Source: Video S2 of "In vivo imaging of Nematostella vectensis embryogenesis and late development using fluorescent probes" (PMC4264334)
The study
The authors inject mRNA for fluorescent probes into unfertilized eggs of the sea anemone Nematostella vectensis, fertilize them, and film the living embryos by confocal microscopy to test how well the probes mark cell structures during development.

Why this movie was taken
It follows cell division in a live embryo, described as blastula stage, carrying two probes at once. Left panel, cyan: Lifeact-mTurquoise2, a small peptide probe that binds F-actin. Right panel, yellow: EB1-mVenus, a Nematostella End-binding 1 protein that tracks the growing plus ends of microtubules. Both panels show the same embryo at the same time, as separated channels of the image series in Video S1. There is no drug or knock-down treatment. Embryos were at room temperature during imaging. The frame interval and scale for this movie are not stated, and no clock or scale bar is visible in the frames supplied.

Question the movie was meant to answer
Where is each probe found in the cells of the living embryo, and how do the two signals and the cells change over time?

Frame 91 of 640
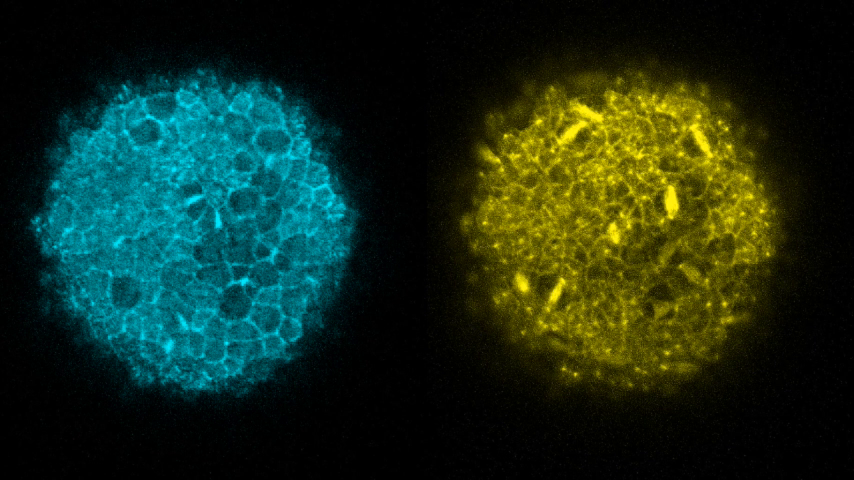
The embryo is a hollow ball of cells, its wall a single epithelial layer, seen here face-on near its surface, so cells fill the field and are cut at different depths. Known biology sets the expectations: cortical F-actin supports each cell's shape, rounds it up for mitosis and helps build the furrow that splits it, while microtubules form the spindle that separates the chromosomes. EB1 concentrates at growing plus ends, so its bright signal mainly reports where microtubules are polymerising. The movie tests whether the two probes follow these changes in a living embryo.

Many cells are now dividing, but not in unison. EB1 concentrates in several rod-shaped spindles pointing in different directions, scattered among cells with only a fine meshwork and bright dots, some probably centrosomes. Several spindles lie where Lifeact shows a rounded cell with an actin rim and dim interior, as expected of mitotic rounding. Near the centre are two dense actin bars, one separating two dim halves, probably a cytokinetic furrow or newly formed daughter contact; later frames should decide. Neighbouring cells keep thin polygonal actin borders, consistent with interphase. EB1 is only about 0.6 times as bright at lower right as at upper left, while Lifeact differs less, so cells probably carry unequal amounts of probe. Synchrony has loosened, if it existed earlier, although a single frame cannot show whether a mitotic wave is passing.

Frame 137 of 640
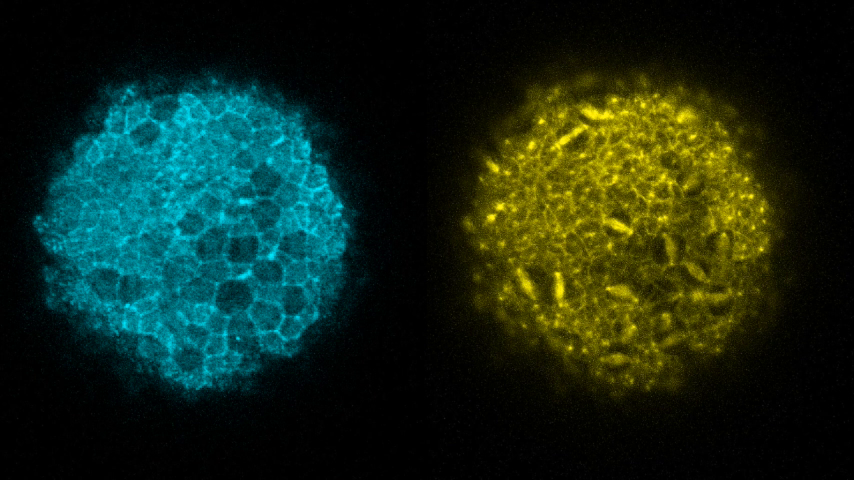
Cells pass through mitosis on their own schedules, some finishing as others enter. Two spindles have completed their course: one right of centre, another near the upper right edge. Each lengthened, lost EB1 from its middle and broke up, consistent with anaphase and spindle disassembly. A dense Lifeact bar then appeared across each former spindle axis, as expected if actin builds the furrow or the new daughter contact where the midzone lay. The earlier central bar has faded, supporting a division that was finishing.

Below the centre, paired EB1 dots became a spindle, strengthening the centrosome reading. More spindles now fill the lower half, in rounded cells with dim interiors. A short central spindle lengthened and swung well away from its starting angle, then held steady; cortical pulling on astral microtubules probably turns it, although tilt within the section could contribute. Several other spindles persist, perhaps in metaphase. The clustered new entries hint at regional timing, but do not establish a wave.

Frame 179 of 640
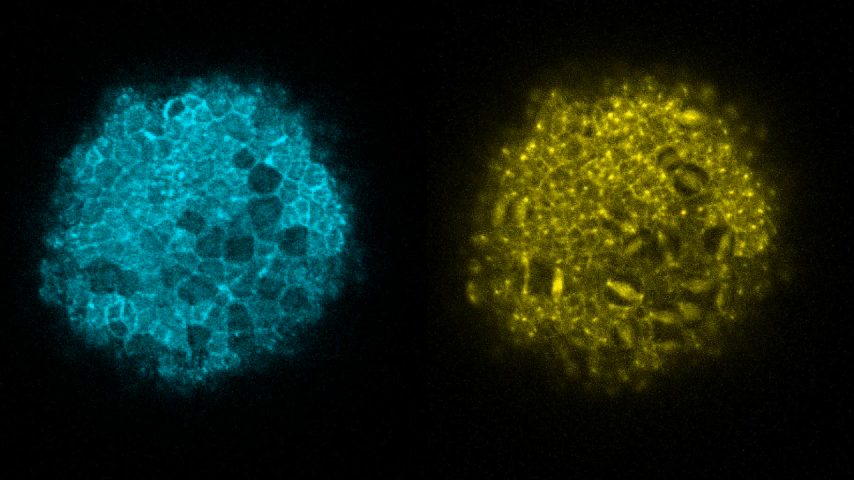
Cytokinesis is quick compared with the time cells spend holding a spindle. Below and right of centre, one large rounded cell became two small dim daughters within about seven frames; dense actin then filled their new contact, which shortened as the neighbours re-packed. At the upper left, a cell lost its EB1 spindle and an actin bar formed across the former axis, repeating the earlier sequence. By contrast, the paired spindles at lower left lasted throughout. One swung parallel to its neighbour early, then thinned to a narrow shaft with bright pole dots, probably anaphase, but no actin bar divides its cell yet.

Other cells are entering mitosis. Below centre, a spindle lengthened and brightened as its cell enlarged in section and its interior dimmed in Lifeact, as expected of rounding. Near the left edge, EB1 dots gave way to two spindles. Much of the upper half now shows only dots and meshwork, so division timing is regionally patchy, without a clear travelling front.

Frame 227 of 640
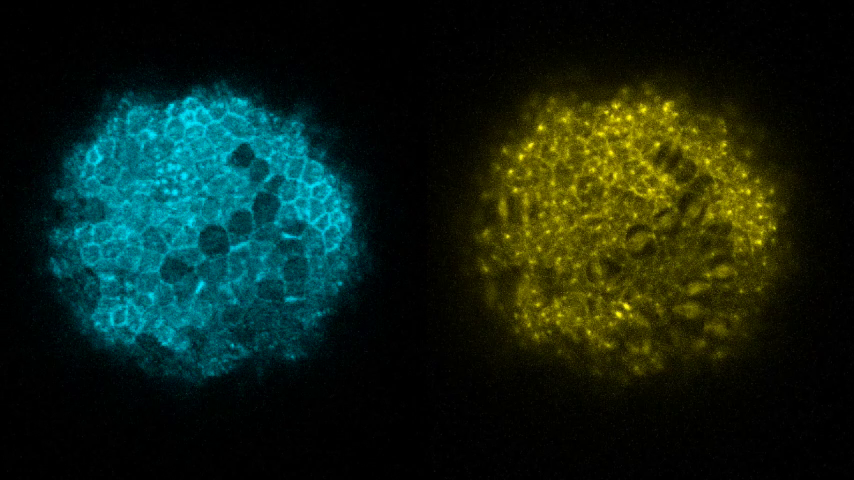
The lower-left spindle pair has divided in sequence rather than together, so even adjacent cells keep separate mitotic clocks. The thinned spindle broke up first and left bright EB1 dots, and Lifeact built a dense bar across its former axis, confirming the anaphase reading. The second spindle then stretched into a long, narrow shaft and vanished, while its rounded cell became smaller dim profiles. The prominent spindle below the centre held its form longer before disassembling, and an actin bar now crosses its old axis too. Anaphase microtubules probably position RhoA-driven actomyosin at the midzone, though neither probe shows that signal.

The first daughters' bar outlasted the spindle and shortened, consistent with a furrow maturing into a cell contact. Toward the upper right, a rounded cell's spindle stretched and faded, the cell split along that axis, and Lifeact then lined the contact between its two dim daughters; a cell right of centre repeated this slightly later. Meanwhile, near the centre, a cell rounded and darkened in Lifeact around a persistent spindle, and several spindles occupy the lower right. Mitotic activity has thus thinned at lower left but continues centrally and on the right, still patchy rather than a clear wave.

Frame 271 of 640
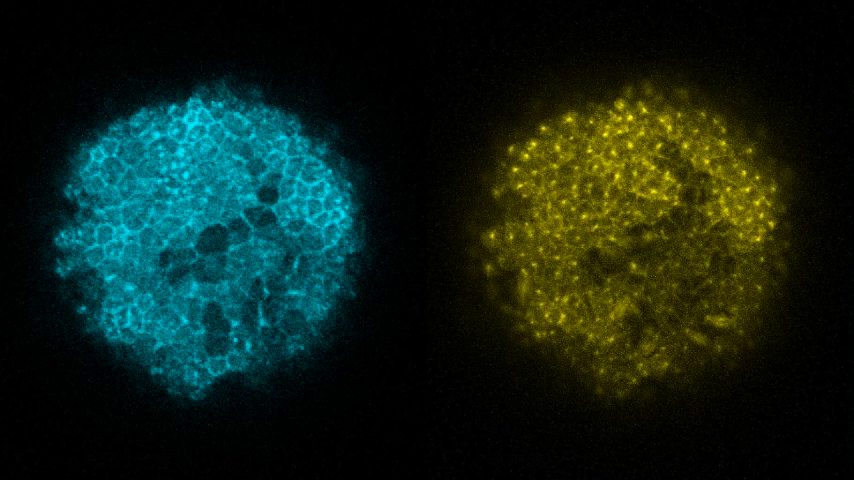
A chain of rounded cells running from the centre toward the upper right is leaving mitosis, in an order that does not follow position. The middle cell elongates first and becomes two small daughters within about seven frames. The lower-left cell and then the upper-right cell split next, while the central cell keeps its spindle longest. Now its EB1 spindle has faded and its Lifeact-dim body has stretched, so it is probably in anaphase. This out-of-order exit argues against a wave along the chain.

Right of centre, another rounded cell widens and splits, and a Lifeact bar then marks the new contact. A few spindles persist at the lower right and left edge. Across the upper half, EB1 meshwork has given way to more discrete bright dots, often about one per cell, probably interphase centrosomes, though a focus shift could contribute. The lower margin has also become indented; Nematostella blastulae are known to fold periodically, but one notch cannot establish that here.

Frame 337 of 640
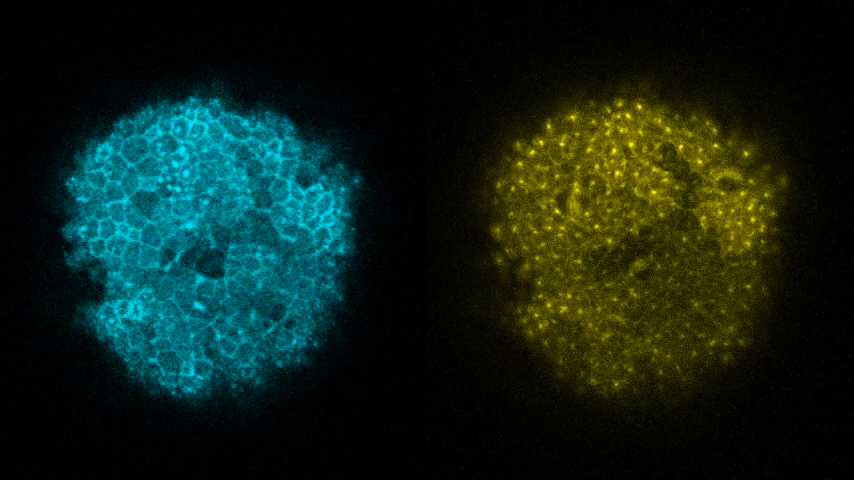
The lower half of the embryo is finishing its round of mitosis just as a few upper cells begin one. The central cell completed division early, and a Lifeact bar now separates its daughters, confirming the anaphase reading. Below it, a spindle disappeared and dense actin formed at the same site. The last prominent lower-right spindle narrowed into a shaft and vanished as its dim cell split. EB1 there is mostly small, separate dots, as expected if daughters have returned to interphase arrays, although this region has been EB1-poor from the start, which also makes it look quiet.

Two rounded cells near the centre had spindles side by side. The left one stretched and gained an actin bar, while its partner still holds a spindle, perhaps waiting on chromosome attachment.

In the previously quiet upper half, EB1 dots and meshwork gave way to a spindle on the left, in a cell dimming in Lifeact. Another spindle-like figure lies in a dim cell at the upper right. This reversal suggests regional cycle offsets, not a demonstrated wave. The lower notch has filled in, so it was transient.

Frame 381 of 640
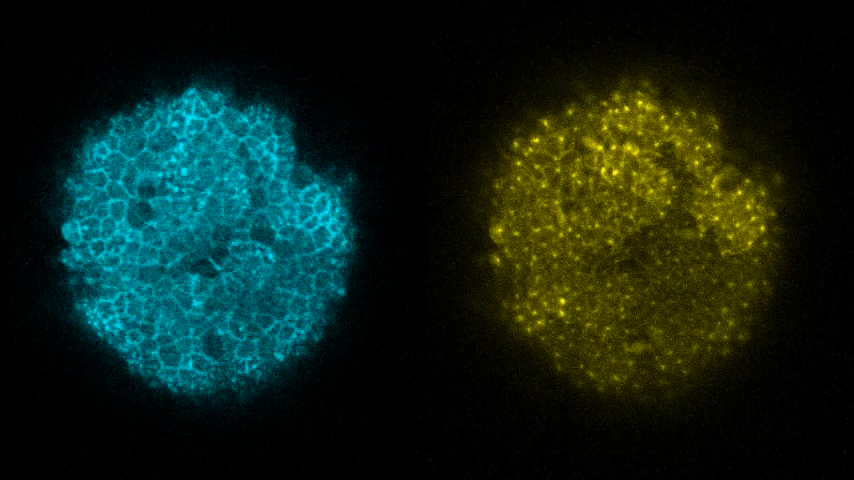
The two lingering mitoses now reach cytokinesis, so the central spindle was delayed rather than arrested. That cell held its EB1 spindle through the first half of the interval. It then stretched toward the upper right as the spindle faded, and pinched into two dim daughters within about seven more frames. Lifeact now shows a dense bar between them, probably actin at the furrow or new contact. The upper-left cell's spindle also lengthens and breaks up, and slightly later the cell splits along that axis, as expected if the spindle sets the cleavage plane. Its lower daughter is partly overlapped by a paler neighbour, which has formed an EB1 streak of its own, probably an early spindle.

Replacements are entering: EB1 spindles appear in a rounded, Lifeact-dim cell near the lower pole and, more faintly, in one right of centre. EB1 also forms brighter, elongated clusters in the upper region, perhaps assembling spindles. The upper-right figure remains ring-like and unresolved.

The left-edge indentation fills while another deepens at upper right. Known blastula folding could explain this, though embryo movement through the optical section remains possible.

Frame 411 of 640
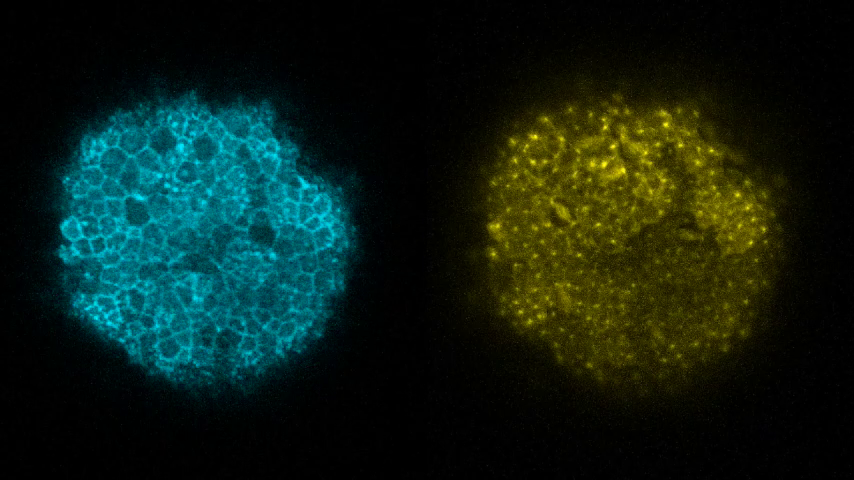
Mitosis is now recruiting upper cells in a cluster, while the central pair returns toward interphase. Several upper cells round and lose interior Lifeact signal, and two of them hold broad, elongated EB1 patches, so the earlier clusters were probably spindles assembling. A dim cell at upper left instead shows an EB1 ring, perhaps microtubules around a nucleus that has not yet broken down.

The neighbour pressed against the new upper-left daughters goes on into its own mitosis. It rounds up, and its faint EB1 streak brightens into a distinct spindle, so adjacent cells are again out of step. Dense actin forms along its upper border, where the small daughter profile shrinks.

Right of centre, a spindle persists throughout. Near the lower pole, the spindle disappears and its dim cell widens and appears to split, while the central daughters' actin bar fades. The cell carrying the ring-like upper-right figure sinks from view, and dense Lifeact then appears at its site, perhaps a new daughter contact, although no split is resolved. The upper-right indentation becomes shallow, making it transient, like the others.

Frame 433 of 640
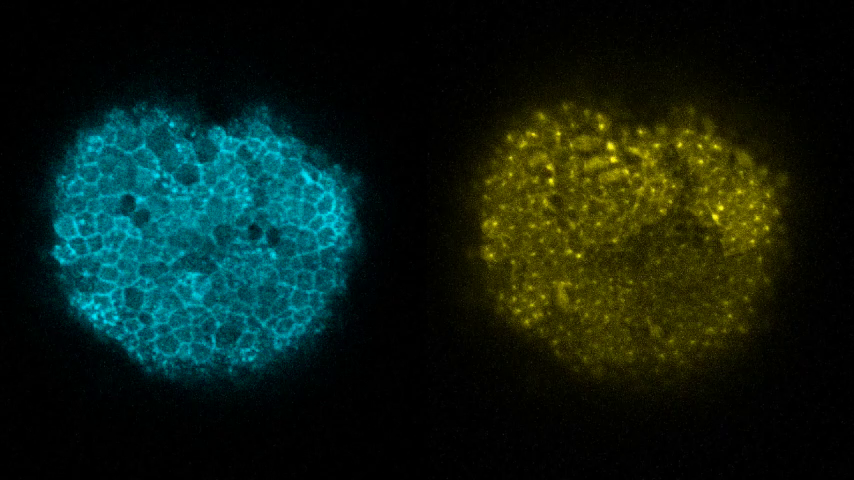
Two cells complete mitosis in turn. The cell right of centre stretches as its EB1 spindle fades, narrows at the waist and becomes two dim daughters. At upper left, the neighbour that entered mitosis late keeps its spindle longer, then its EB1 shaft thins and it splits along the same axis. Both daughter pairs still lack a conspicuous Lifeact bar, so dense contact actin probably accumulates after most of the constriction.

The upper cluster stays mitotic, with elongated EB1 patches in enlarged, Lifeact-dim cells. The upper-left EB1 ring gives way to brighter dots, consistent with nuclear envelope breakdown, although no nuclear marker confirms it.

Below, EB1 spindles become distinct at lower left and near the lower pole. The polar one occupies an enlarging dim profile beside a smaller one, and a Lifeact bar now stands between the two, across the axis of the earlier spindle. The earlier split was therefore probably real, with the larger profile a neighbour entering mitosis over one daughter. A notch deepens at the upper margin, perhaps from epithelial folding; its proximity to mitotic cells does not establish a causal link.

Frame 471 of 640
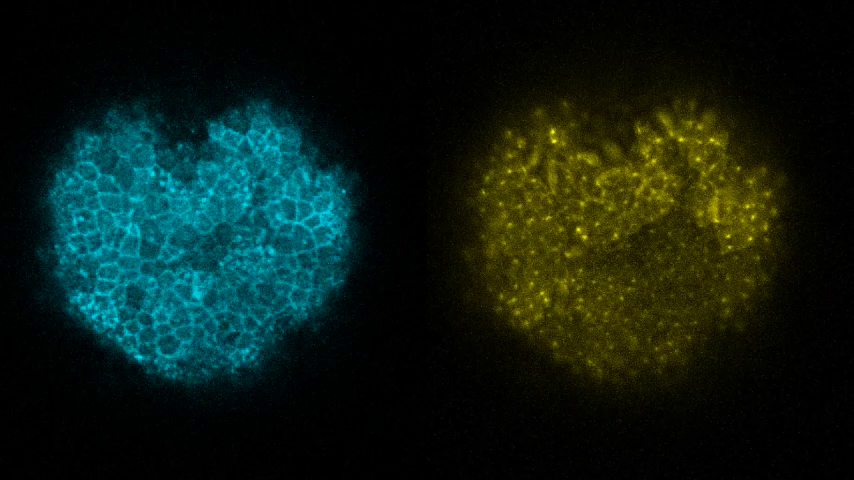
The upper wall dips inward while many of its cells are mitotic. The notch deepens progressively until the section is heart-shaped. Cells at its floor dim gradually in Lifeact, as expected if they sink out of the section rather than die. The transmitted-light view of the same embryo keeps a round outline, so this is a local dip of the imaged surface, not a fold through the whole embryo. Elongated EB1 figures now line both flanks, so mitotic entry extends well beyond the earlier cluster, and on the right a pair of very bright EB1 foci turns into a sharp spindle, as expected of centrosomes building one. In other work, Nematostella blastulae fold in step with cleavage cycles, and rounding Drosophila epithelial cells reduce E-cadherin [PMC7132200]; loosened contacts might make this wall easier to bend, but neither probe measures force.

The two new daughter pairs leave mitosis. Right of centre, Lifeact marks a narrow contact between the dim profiles, which shrink and blend into the epithelium. At upper left, dense actin forms as the lower dim profile fades and the upper one follows, supporting late contact reinforcement.

The lower-left spindle persists for most of the interval, then becomes indistinct, though its cell stays dim and undivided. The polar cell becomes smaller and irregular late, perhaps beginning cytokinesis.

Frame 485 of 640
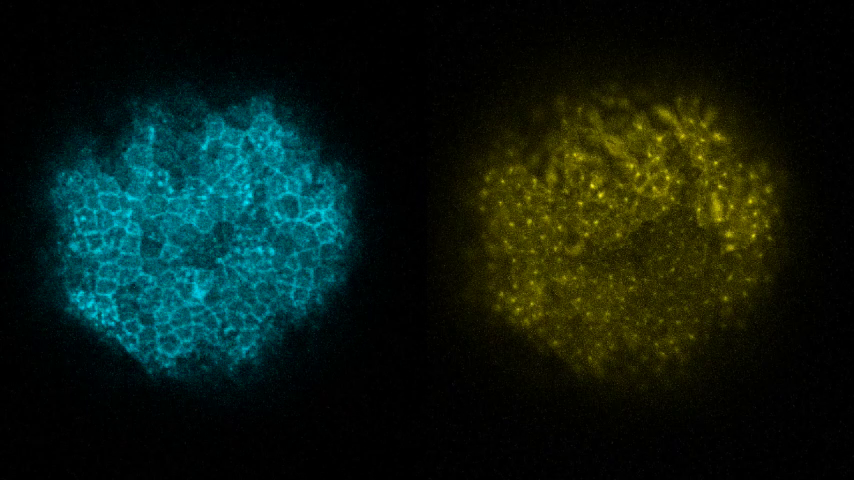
The upper fold is opening out again while the cells lining it remain in mitosis. Rounded, Lifeact-dim cells refill the notch, several of them carrying elongated EB1 spindles, which supports the earlier reading that the floor cells had sunk out of the section rather than died. Meanwhile a new indentation deepens at the upper-left shoulder and the lower-left margin flattens, so the wall is changing shape rather than simply smoothing; embryo movement through the section could contribute. On the fold's left flank, Lifeact builds a dense bar early in the interval that then persists, perhaps a new daughter contact, although no preceding split is clear.

Left of centre, a cell darkens in Lifeact while EB1 dots give way to a curved figure, probably microtubules reorganising at mitotic entry. The right-flank spindle persists and ends more sharply defined in its rounded cell. At lower left, the dim cell lengthens along the axis of its lost spindle, whose EB1 now remains only toward the ends, and breaks into two small dim profiles with a paler Lifeact band between them, so it probably divided. The polar cell blends into the epithelium without a resolvable furrow, so its division remains unconfirmed.

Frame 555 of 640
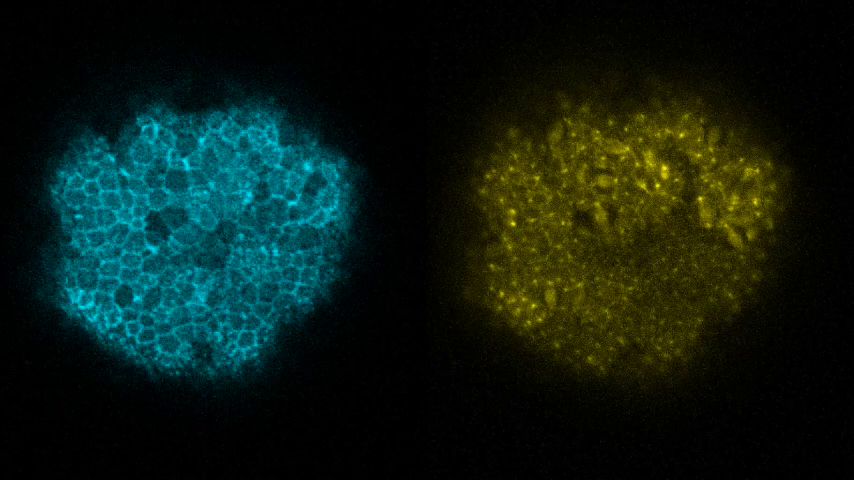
The fold at the top flattens as mitosis spreads into the cells that lined it. The notch narrows in steps until rounded cells nearly close the upper margin, and one newly dim in Lifeact, near the old floor, overlies a short EB1 spindle. Dense Lifeact bars appear early on the notch's inner edge and last throughout. A neighbouring EB1 spindle shrinks to a row of dots as they form, so some are probably new daughter contacts, but no furrow is resolved and actin-rich junctions at the bend remain possible.

On the right flank, the rounded cell now divides clearly. Its EB1 spindle stretches and empties in the middle, the cell pinches into two small daughters along that axis within about eight frames, and only then does dense actin fill their contact. Beside it, EB1 foci in another cell become a spindle, so the flank keeps recruiting. At lower left, a cell rounds and darkens around a spindle that then persists, probably awaiting anaphase. Very bright EB1 foci arise late near the top, possibly active centrosomes.

The dark cell left of centre now needs a more cautious reading: it ends dim in EB1 too, with a spindle-like figure beside it, so low probe content or sinking from the section may explain it better than mitosis.

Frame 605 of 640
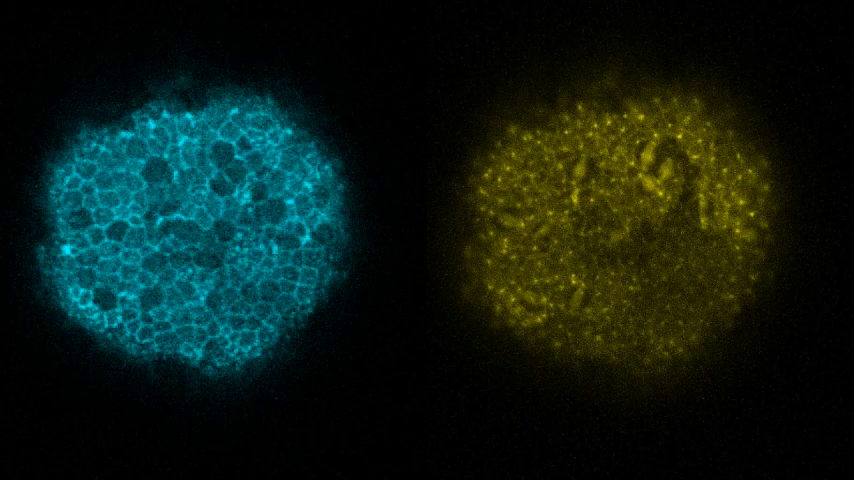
The wall smooths out while mitosis continues in it, so folding and cell division are not locked cell by cell. The upper notches fill progressively and the outline ends nearly round, although a dip at the left edge comes and goes.

Adjacent cells again keep separate clocks. Of two rounded cells below the old notch, the right one becomes two small dim daughters, with Lifeact soon dense between them; the left one remains rounded around an EB1 spindle. At lower left, the waiting cell loses its spindle and splits, while its neighbour forms one that persists. Near the left edge, two cells newly dim in Lifeact acquire elongated EB1 figures.

Near the upper centre, the bright EB1 foci give way to spindles in dim cells, supporting the centrosome reading. The darkest cell left of centre shrinks into irregular profiles and nearly disappears, so sinking or division both remain possible. The spindle beside it thins, shows bright pole dots, then fades, probably anaphase in a neighbouring cell.

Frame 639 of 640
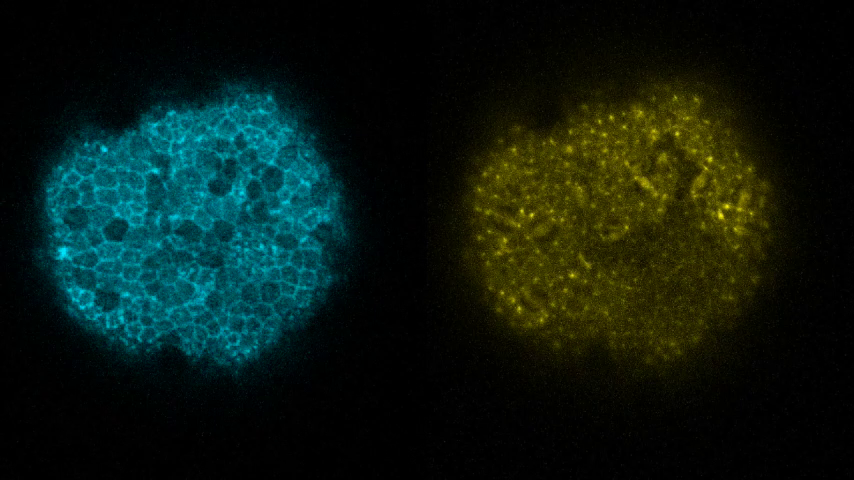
The blastula ends the movie still dividing asynchronously while its wall begins to bend again. A notch deepens at the upper-left shoulder and another appears at the lower margin, so the smooth outline was transient. This repeat fits known blastula folding, although movement through the section could contribute.

In the upper left, a cell's EB1 spindle narrows and fades as its Lifeact-dim body elongates. It pinches into two dim profiles along the spindle axis within about six frames, again fitting spindle-guided cleavage. At lower left, the cell that had been holding a spindle does the same: its spindle breaks up early, its dim body stretches along that axis, and it becomes two small profiles that later fade. Upper-centre spindles become fewer as one dim cell narrows and breaks into small profiles, while its lower neighbour stays rounded around a spindle.

On the right, a long EB1 shaft breaks up as its wide dim cell resolves into smaller profiles, and a short Lifeact bar follows nearby, probably new contact actin. Two adjacent cells then round and darken, and an EB1 spindle sharpens beside bright late foci, so mitosis is still recruiting cells. The left-edge spindles persist, probably awaiting anaphase. A central EB1 ring remains unresolved; it could be perinuclear microtubules or a tilted spindle.

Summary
The blastula wall is a single epithelium whose cells divide by coupling two cytoskeletons: microtubules form the spindle, and cortical actin shapes the rounded cell and its cleavage. Cells divided asynchronously throughout. By frame 91, EB1 spindles lay scattered among cells with only dots and meshwork. In the clearest divisions, a Lifeact-dim cell rounded around a spindle, the spindle stretched and faded, and two small daughters formed within about seven frames (frames 137–271, 545, 627). Each image is held for about four frames, so that is only about two time points. Dense Lifeact then marked many new contacts and later faded.

Mitotic activity shifted regionally. It was strong in the lower half to about frame 227, along a central chain to frame 271, then increasingly among upper cells from frames 337–411 and on the right flank from about 471, without a demonstrated wave. The wall also bent: the upper margin became heart-shaped by frame 471 and began refilling by 485, the section was smallest near 511, its outline was nearly round by 605 and notched again by 639. Cell profiles in the central and lower wall tend to be smaller late in the movie, as expected of cleavage without growth, although section depth could contribute.

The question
The movie answers this partly. Lifeact marks cell borders in interphase and mitosis, appears low inside rounded mitotic cells, and concentrates at new daughter contacts (frames 91, 227, 271, 555). EB1 marks spindles, bright dots that are probably centrosomes, and a fine meshwork (frames 91, 137, 411, 639). The sequence from spindle to split to actin bar is clear for individual cells in frames 137–271, 531–555 and 585–593.

It leaves several things open: individual plus-end comets are not resolved, no nuclear marker stages mitosis, and absolute rates are unavailable without a frame interval. EB1 brightness also varies between regions independently of mitosis. A sharply bordered lower-right area is EB1-poor from the first image, mostly about 0.5–0.6 times the upper left, while Lifeact usually differs less; unequal inheritance of injected mRNA is a probable cause. EB1 at upper left falls by about half over the movie and Lifeact by about a fifth, probably partly from bleaching, so late and early brightness cannot be compared directly.

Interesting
First, neighbours keep separate mitotic clocks, and the chain seen to frame 271 divided out of positional order. Nematostella cleavage is described elsewhere as non-synchronous [PMC4476184], and this blastula behaves the same way. Local cell-cycle timing may therefore outweigh any travelling signal. I am fairly confident of the asynchrony, less of its cause. Tracking lineages in whole-embryo stacks with a histone marker and a cell-cycle reporter would test this.

Second, the wall dips and refills while cells divide (frames 433–605). The transmitted-light view of the same embryo stays round in outline, so these are local dips of the imaged surface, not folds through the whole embryo. Known blastula folding may involve contacts loosened by mitosis, but embryo movement through the section could contribute, so confidence is moderate for local bending and low for a causal link. Volumetric imaging with a membrane marker, combined with timed cell-cycle arrest, would test it.

Third, dense actin often appears after most of the constriction (frames 433–471, 545–555), and one spindle swung before settling (frame 137). Actin may reinforce new contacts late, while cortical pulling may set the division axis. Confidence is moderate for the first and low for the second. Faster imaging with myosin and cadherin markers, and dynein or NuMA disruption, would separate these possibilities.

